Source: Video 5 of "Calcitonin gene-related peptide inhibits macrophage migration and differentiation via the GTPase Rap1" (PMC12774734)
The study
The authors ask whether the sensory-nerve neuropeptide CGRP affects macrophages, the precursors of the odontoclasts that resorb tooth roots after replantation. They use a rat tooth replantation model and cultured bone marrow-derived macrophages (BMMs) from male C57BL/6J mice, grown with M-CSF.

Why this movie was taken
It is one of two live-cell movies of the control group (BMMs without CGRP); three companion movies show CGRP-treated BMMs. The live imaging was done alongside fixed-cell staining of actin and vinculin, to observe the cytoskeleton and cell protrusions. The image is greyscale; no fluorescent marker is mentioned for it, and the microscope used for the movies is not stated. A white box marks a magnified area and a red arrow points to a BMM chosen by the authors; box and arrow are at different places in the first and last frames. The supplement calls it 20-second imaging, which may be playback length; real frame interval and scale are not given.

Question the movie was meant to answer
What do control macrophages do over time in their shape, protrusions and position?

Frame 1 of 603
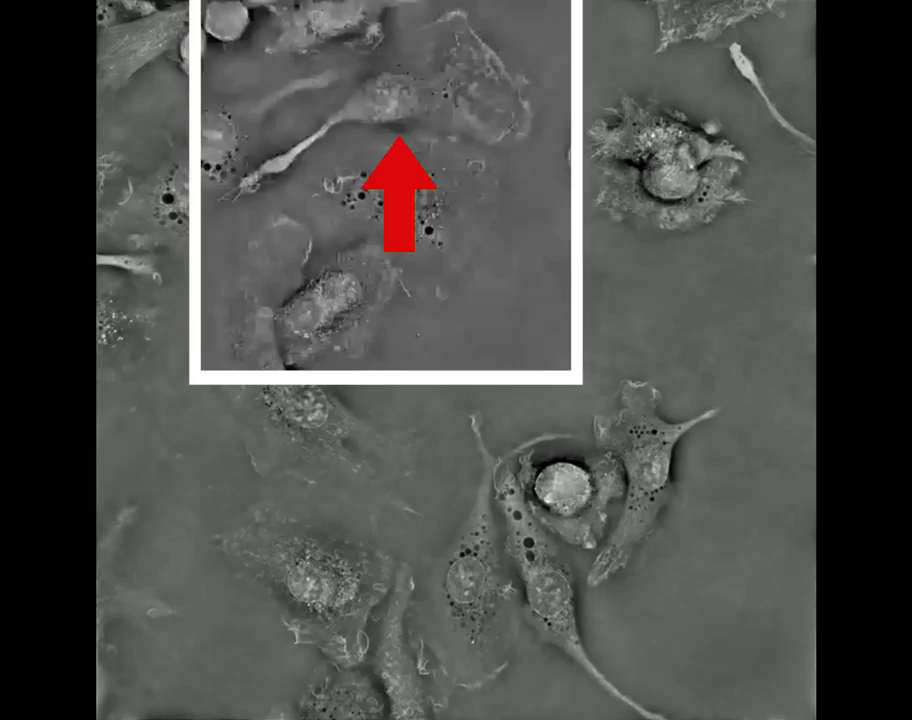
These are bone marrow-derived macrophages kept alive by M-CSF, without CGRP, crawling on a flat substrate. In macrophages generally, branched actin pushes out lamellipodia and ruffles at the front, adhesions containing proteins such as vinculin grip the surface, and myosin contraction pulls in the rear. Ruffles that fold back can also trap fluid as macropinosomes. The movie asks how control cells use this machinery to change shape and move, as a baseline for the CGRP-treated cells.

The population is already attached and varied in shape, as expected if cells are at different stages of spreading and crawling. The arrowed macrophage is polarised: a thick nucleated body draws out into a long process with a frayed tip, while a thin, ruffle-edged sheet lies at the opposite end, though that sheet could belong to an overlapping neighbour. The process is probably a trailing tail, but one frame cannot show direction. Other cells are flat with short curved ruffles, or spindle-shaped. Many hold dark round vacuoles beside the nucleus, probably macropinosomes or other endosomes, since the label-free contrast appears to follow optical density. One spherical cell sits among spread neighbours; it could be dividing, loosely attached or dying.

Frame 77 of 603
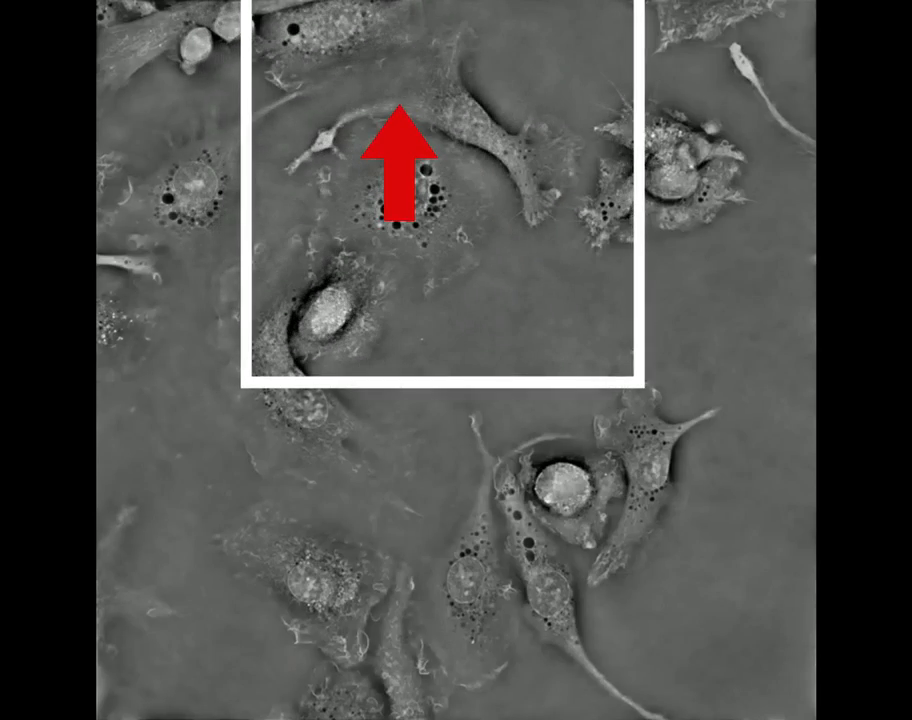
The arrowed macrophage migrates, and at first its rear comes along. In the first of two jumps its nucleated body moves rather more than one nuclear diameter toward the former ruffled sheet, and the frayed tail end pulls in at least as far, gathering into a bulb. This supports the trailing-tail reading and suggests the sheet was this cell's own front. In the second jump the body gains little ground: the cell narrows, its sides become concave, and a thin point extends again beyond the tail bulb. The front is also reorganised, because a stout protrusion with a finely fringed tip grows beside the sheet, which shrinks to a faint remnant. Actin assembly probably drives the new protrusion, while myosin tension pulls the body and tail against adhesions.

A flat neighbour becomes a thick oval, probably by contracting or loosening its adhesions; early mitotic rounding is possible. The vacuolated cell gathers larger vacuoles, perhaps by fusion of macropinosomes. Only the boxed region advances, in steps, so the unchanged cells outside cannot be called stationary.

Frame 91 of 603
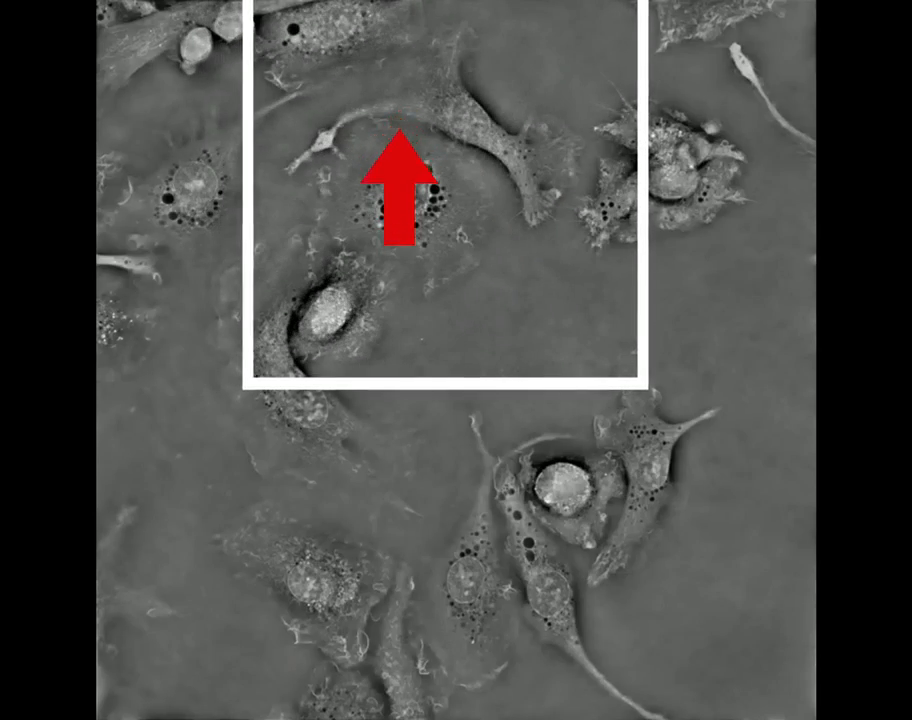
The macrophages show no visible change over this interval. The elongated cell keeps the same nucleated body, fringed front protrusion, faint side sheet and thin tail with its bulb and pointed end, and the oval neighbour neither rounds further nor respreads. Even the fine fringes and small ruffles, which in living macrophages usually remodel faster than the body moves, hold their exact shape. The movie is therefore probably repeating one recorded time point while the box and arrow shift, so this is not evidence that the cells paused or that their adhesions stabilised.

The vacuolated cell has not lost vacuoles either; the moving arrow simply covers different ones. What remains is a snapshot of a cell stretched between its front and a still-extended tail, and it cannot show whether that tail is held, being pulled in or growing.

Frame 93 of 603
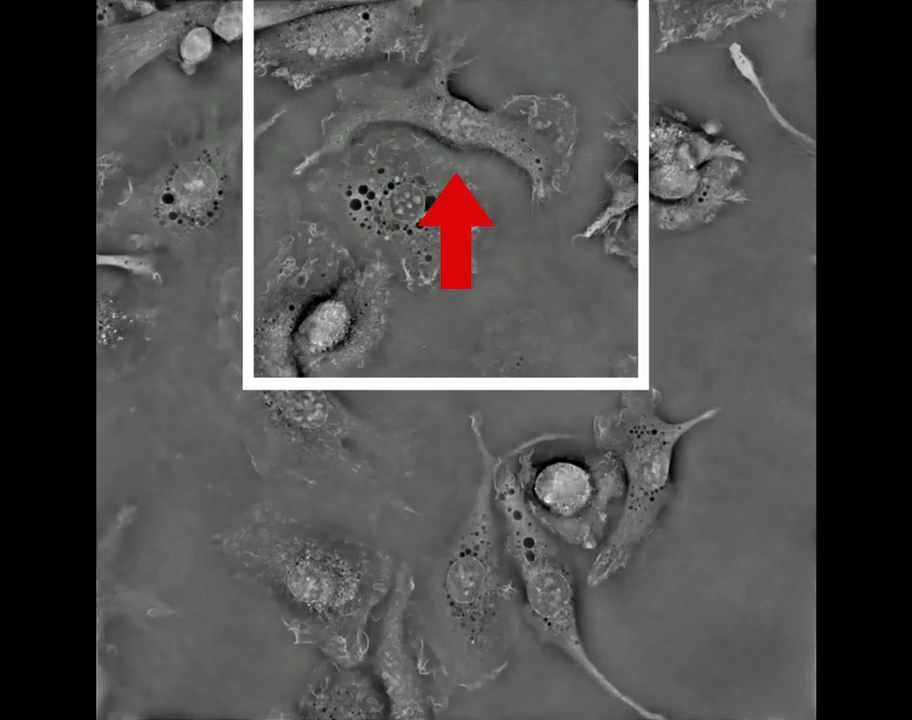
The arrowed macrophage re-spreads instead of crawling onward. Its nucleated body stays near its earlier position, while the faint sheet beside the front expands into a broad lamella with a ruffled rim. The neighbouring fringed protrusion narrows and pulls back slightly, so growth has probably shifted between competing actin-driven fronts. At the far end, the thin strand and its bulb become a wider, flatter process with small ruffles, its tip still in nearly the same place. This weakens my reading of a simple tail awaiting release: that end stays anchored and can spread again, so the cell probably lacks one fixed front.

The vacuolated neighbour now has large vacuoles on a side that held mostly small ones, through redistribution, fusion or new uptake; the arrow hides part of the cell. The oval cell remains thick without visibly dividing, which lends mitotic rounding no support. The change comes in one jump of unknown duration, so it gives no speed.

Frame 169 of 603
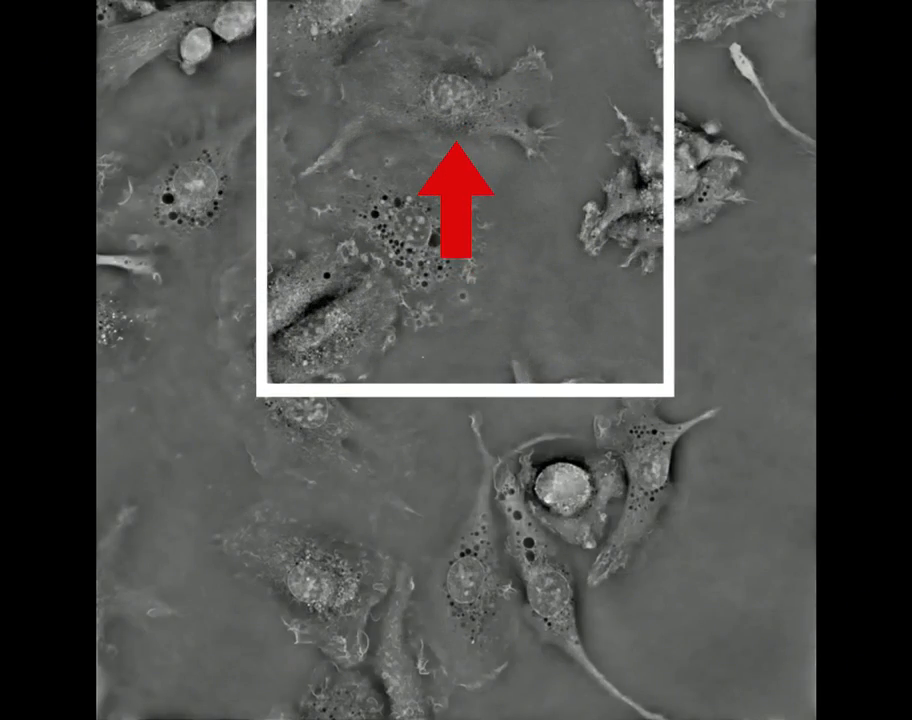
The arrowed macrophage flattens in place. First its ruffled lamella shrinks while the body stays thick; then the whole cell thins, exposing a round nucleus amid faint cytoplasm. Its front is now a concave edge between two corners, one ruffled and one finely spiked, as expected if actomyosin tension bows the margin between adhesions. The opposite process still ends in nearly the same place, so the cell probably remains anchored at both ends and remodels without much net travel.

The oval neighbour also re-spreads, becoming long and flat beside a dark cleft. This favours temporary contraction over a dying or detaching cell, and a mottled cell probably already lay across that cleft, so the pair is not evidence of division. In the vacuolated cell, the large vacuoles away from the migrating cell's front give way to many smaller ones on the same side of the nucleus and toward the oval cell, while one large vacuole stays across the nucleus, partly under the arrow. Macropinosomes in macrophages shrink as they lose ions and water (PMC9203271), but renewed uptake is also possible. The cell at the box edge shifts from a thin process to a broad ruffled one, then to a thick, folded one, while a process entering below advances and withdraws.

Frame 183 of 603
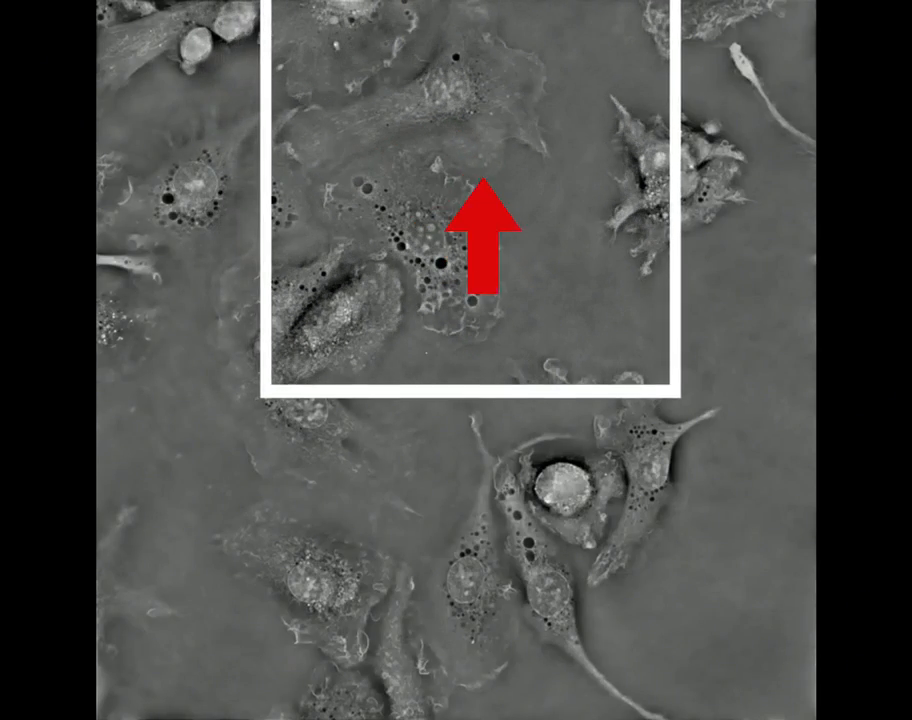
The arrowed macrophage now fills in its front without travelling. The concave edge is replaced by a broad, thin lamella with a gently ruffled rim, and the finely spiked corner is reduced to a single point. Branched actin has probably pushed membrane out between the two adhesive corners, overcoming the tension that had bowed the margin inward. The nucleus barely moves, while the opposite process widens into a faint band, so its old narrow tip no longer marks a fixed anchor. That favours spreading at both ends over tail release.

The vacuolated neighbour extends a ruffled lamella into open substrate, with a large dark vacuole close behind, consistent with ruffle-driven fluid uptake, though fusion of older vacuoles could also produce it. The macrophage above spreads a ruffled margin, whereas the one at the box edge retracts its thick folded process to shorter, pointed remnants. Neighbours therefore protrude and withdraw independently. The cells hold still, then change in one jump, so no rate can be read.

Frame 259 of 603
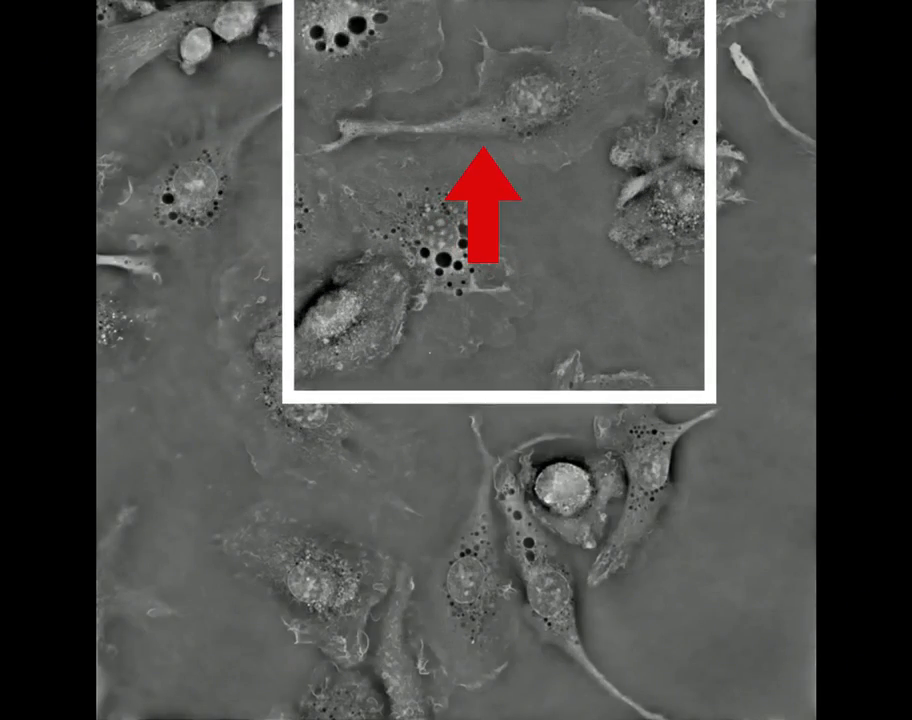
The arrowed macrophage now crawls. First its flat rear band gathers into a narrow tail while the nucleus advances and a broad, thin lamella spreads ahead. Then the nucleus moves on again, nearly two of its own diameters in total relative to its neighbours, and the tail follows, its tip now a free fork. Branched actin probably extends the lamella while myosin pulls in the rear as adhesions there let go. This restores the tail-release reading I discounted in the last note. Fine spikes beside the nucleus, perhaps retraction fibres, give way to a concave edge with a pointed corner.

The box-edge neighbour reverses its withdrawal, respreading spiky remnants into ruffled lobes close to the advancing lamella, but contact is unclear. The vacuolated cell spreads a thin lamella while its vacuoles cluster, then become fewer and larger, consistent with fusion. The macrophage above also shows larger vacuoles, though it is only partly in view.

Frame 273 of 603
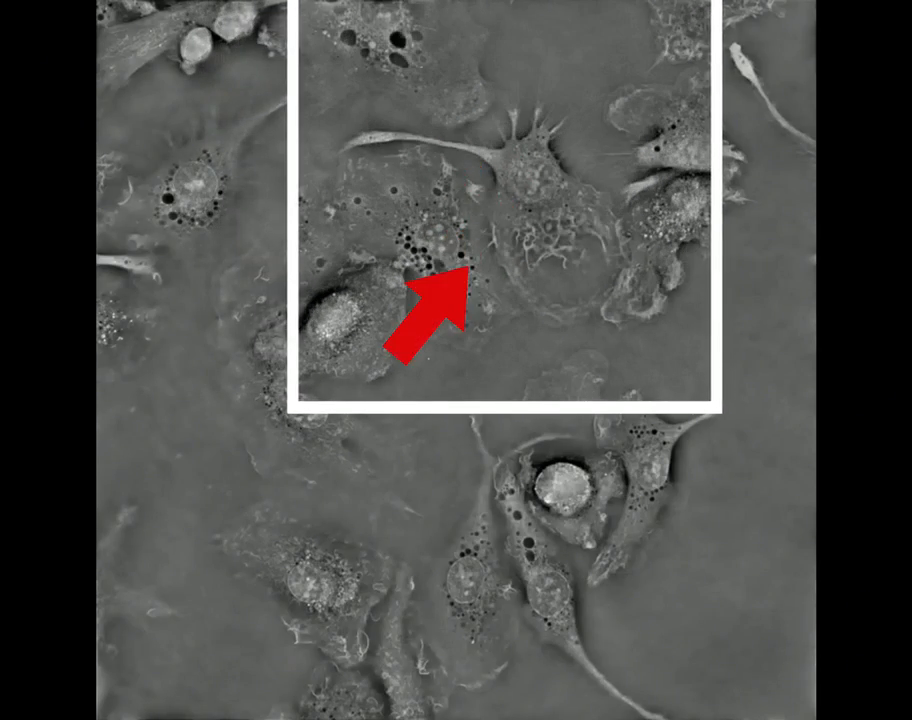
The arrowed macrophage abandons its previous front and turns roughly at right angles, into the open substrate between its vacuolated and box-edge neighbours. Its broad lamella ahead is gone, and a new rounded one spreads on its flank. The body follows by about one and a half nuclear diameters, thickens and leaves stiff spikes on the side it moved away from, probably retraction fibres held by remaining adhesions. The tail thins and bends, yet its tip stays nearly in place, so the rear release seen last time was only a step and adhesion there persists or has re-formed.

Curled, branching ridges stand on the new lamella, probably dorsal ruffles, where actin lifts membrane upward. Such ruffles can close into macropinosomes, but no large vacuoles are visible there yet.

The vacuolated cell again replaces large vacuoles with many small ones, consistent with repeated uptake, fusion and shrinkage. The box-edge neighbour's lower lobe folds up near the new lamella; contact is possible but unproven. All this comes in one jump.

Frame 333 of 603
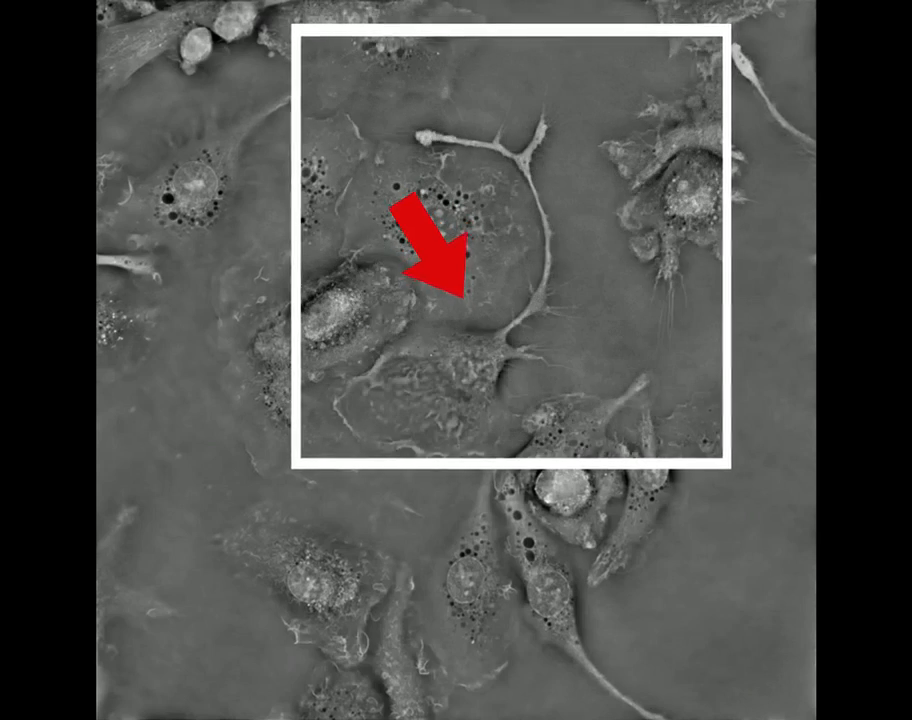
The arrowed macrophage makes its longest advance so far, but its rear barely keeps up. The body first moves about three nuclear diameters behind a broad lamella, with concave margins between three trailing strands. It then turns toward its oval neighbour and covers more than two further diameters, and the lamella re-forms on that side. The tail is now a long, curved strand that records this path. It forks near the site of the former spikes, which fits their being retraction fibres: adhesions there probably still hold membrane, and one arm has become a second tail branch. The old tip creeps forward by only about one and a half nuclear diameters, so rear release is partial and slow. The dorsal ruffles fade from the lamella in the first jump, but short, curved ridges cover the cell's upper surface after the second. No large vacuoles are obvious beneath them, so this episode gives no sign of macropinocytosis.

The box-edge neighbour draws its lower lobe into a thick, bulb-tipped stalk that reaches further out, then retracts it, leaving fine, probably adhesive fibres. The vacuolated cell spreads a rounded margin beside the tail, with its vacuoles still mostly around the nucleus. The changes come in two jumps, so no speeds can be read.

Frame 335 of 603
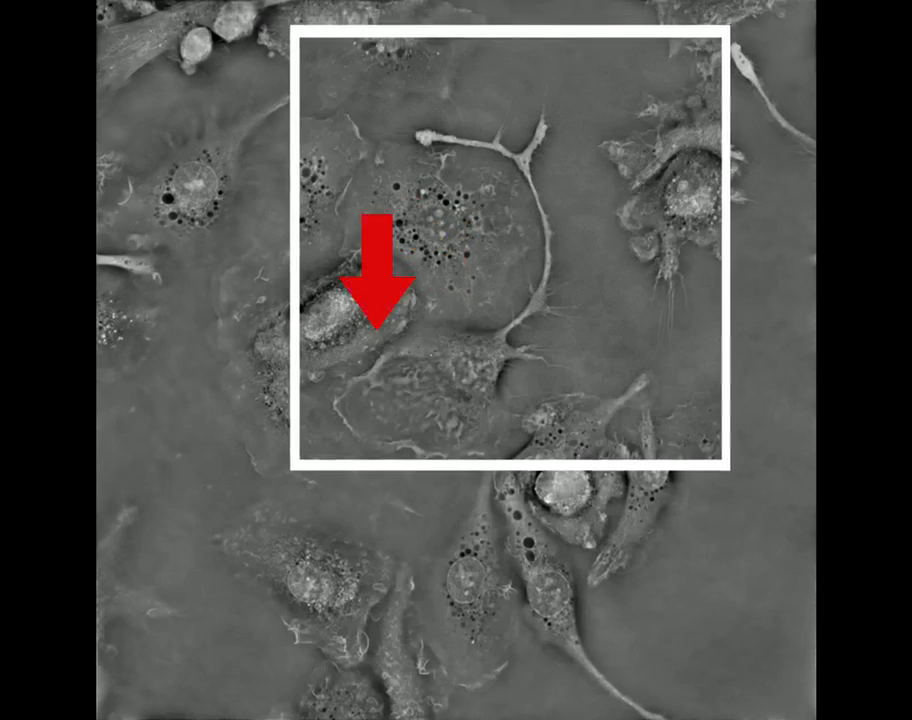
The macrophages do not visibly change over this interval. The migrating cell keeps the same lamella, forked tail and retraction fibres, so this is probably the same recorded time point held on screen, and it says nothing about whether the cell paused or its adhesions strengthened.

The shifted arrow does uncover more of the vacuolated neighbour: many dark vacuoles ring its nuclear region, with only a few scattered toward the migrating cell. They were covered before, so they are not new. The short, curved ridges on the migrating cell's upper surface also stay as they were. They could be actin-driven ruffles or folds in a slackened membrane, and a still view cannot separate the two, so fluid uptake by this cell remains unshown.

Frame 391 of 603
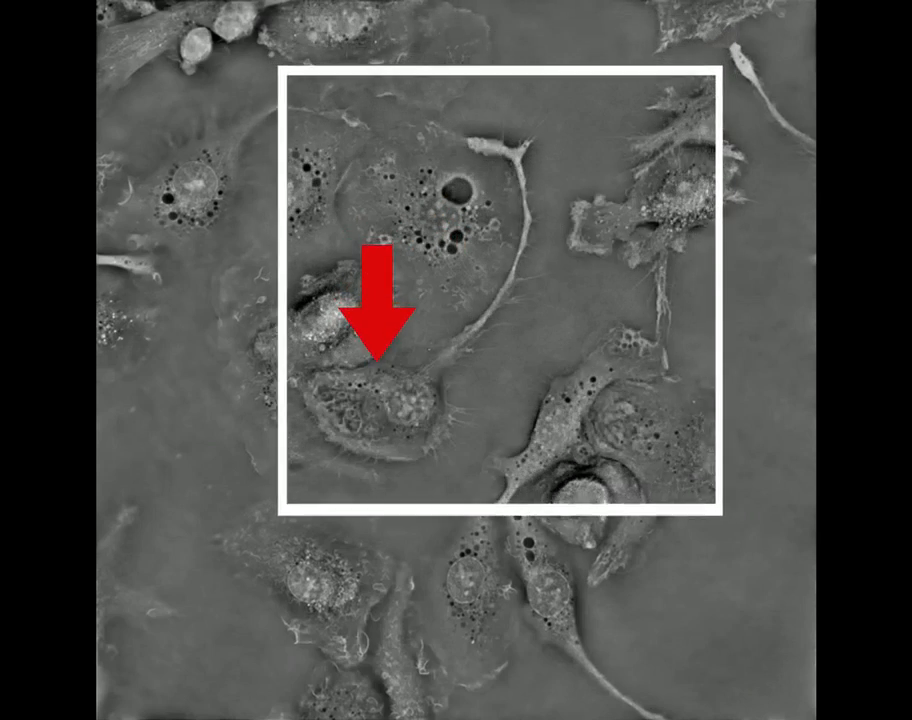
The arrowed macrophage draws its body up into the space its lamella had covered, ending as a compact oval. The nucleus advances about one and a half of its own diameters, the margin ahead edges past the oval neighbour, and the flank facing the open substrate withdraws, leaving fine fibres probably still stuck there. The tail yields too: its old tip slides toward the fork by about one nuclear diameter, the side branch shortens, and the curved strand draws inward, leaving hairlike fibres on its outer side. This suggests that actomyosin tension is overcoming some adhesions, although the strand still spans most of its former path.

Rounded, ring-like ridges now stand beside the nucleus, and a few small dark vacuoles lie near the tail base. The rings could be macropinocytic cups closing, but folds in slack membrane would look similar.

The vacuolated neighbour now holds one very large vacuole and two medium ones among fewer small ones, which favours fusion. The box-edge cell spreads a broad ruffled lobe and sends a thin stalk toward a neighbour's frilled process; contact is unproven. All this again arrives in one jump.

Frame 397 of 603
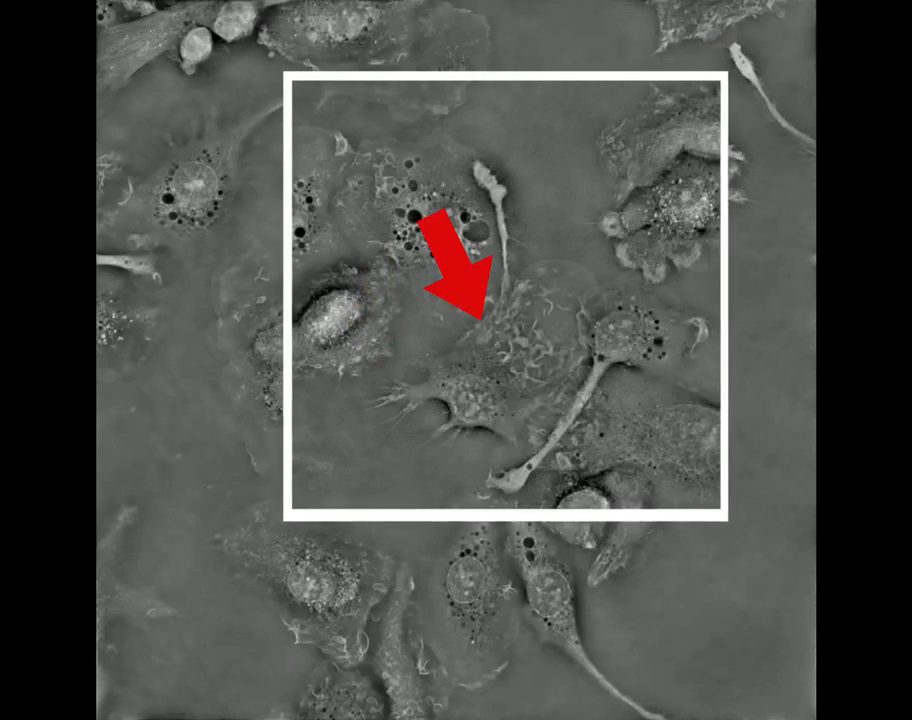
The arrowed macrophage reverses direction, turning the flank it had just withdrawn into a broad new front. A thin lamella spreads into the open substrate, the nucleus shifts the same way by roughly its own diameter, and the former leading side becomes a rear with concave margins and long spikes, probably retraction fibres still held by adhesions. The old tail now meets the new front as a shorter strand, so the cell has swapped its ends rather than finished releasing that tail.

Curled, branching ridges cover the new lamella. Because this membrane is thinly spread, they look more like actin-driven dorsal ruffles than slack folds, yet no large vacuoles accompany them.

The spindle-shaped neighbour gathers its body ahead of a long tail, beside this lamella; contact is unproven. The box-edge cell withdraws its stalk and broad lobe into rounded lobes. The vacuolated cell has several medium vacuoles and one larger, paler one, consistent with shrinkage or renewed fusion. This is one jump, then a hold.

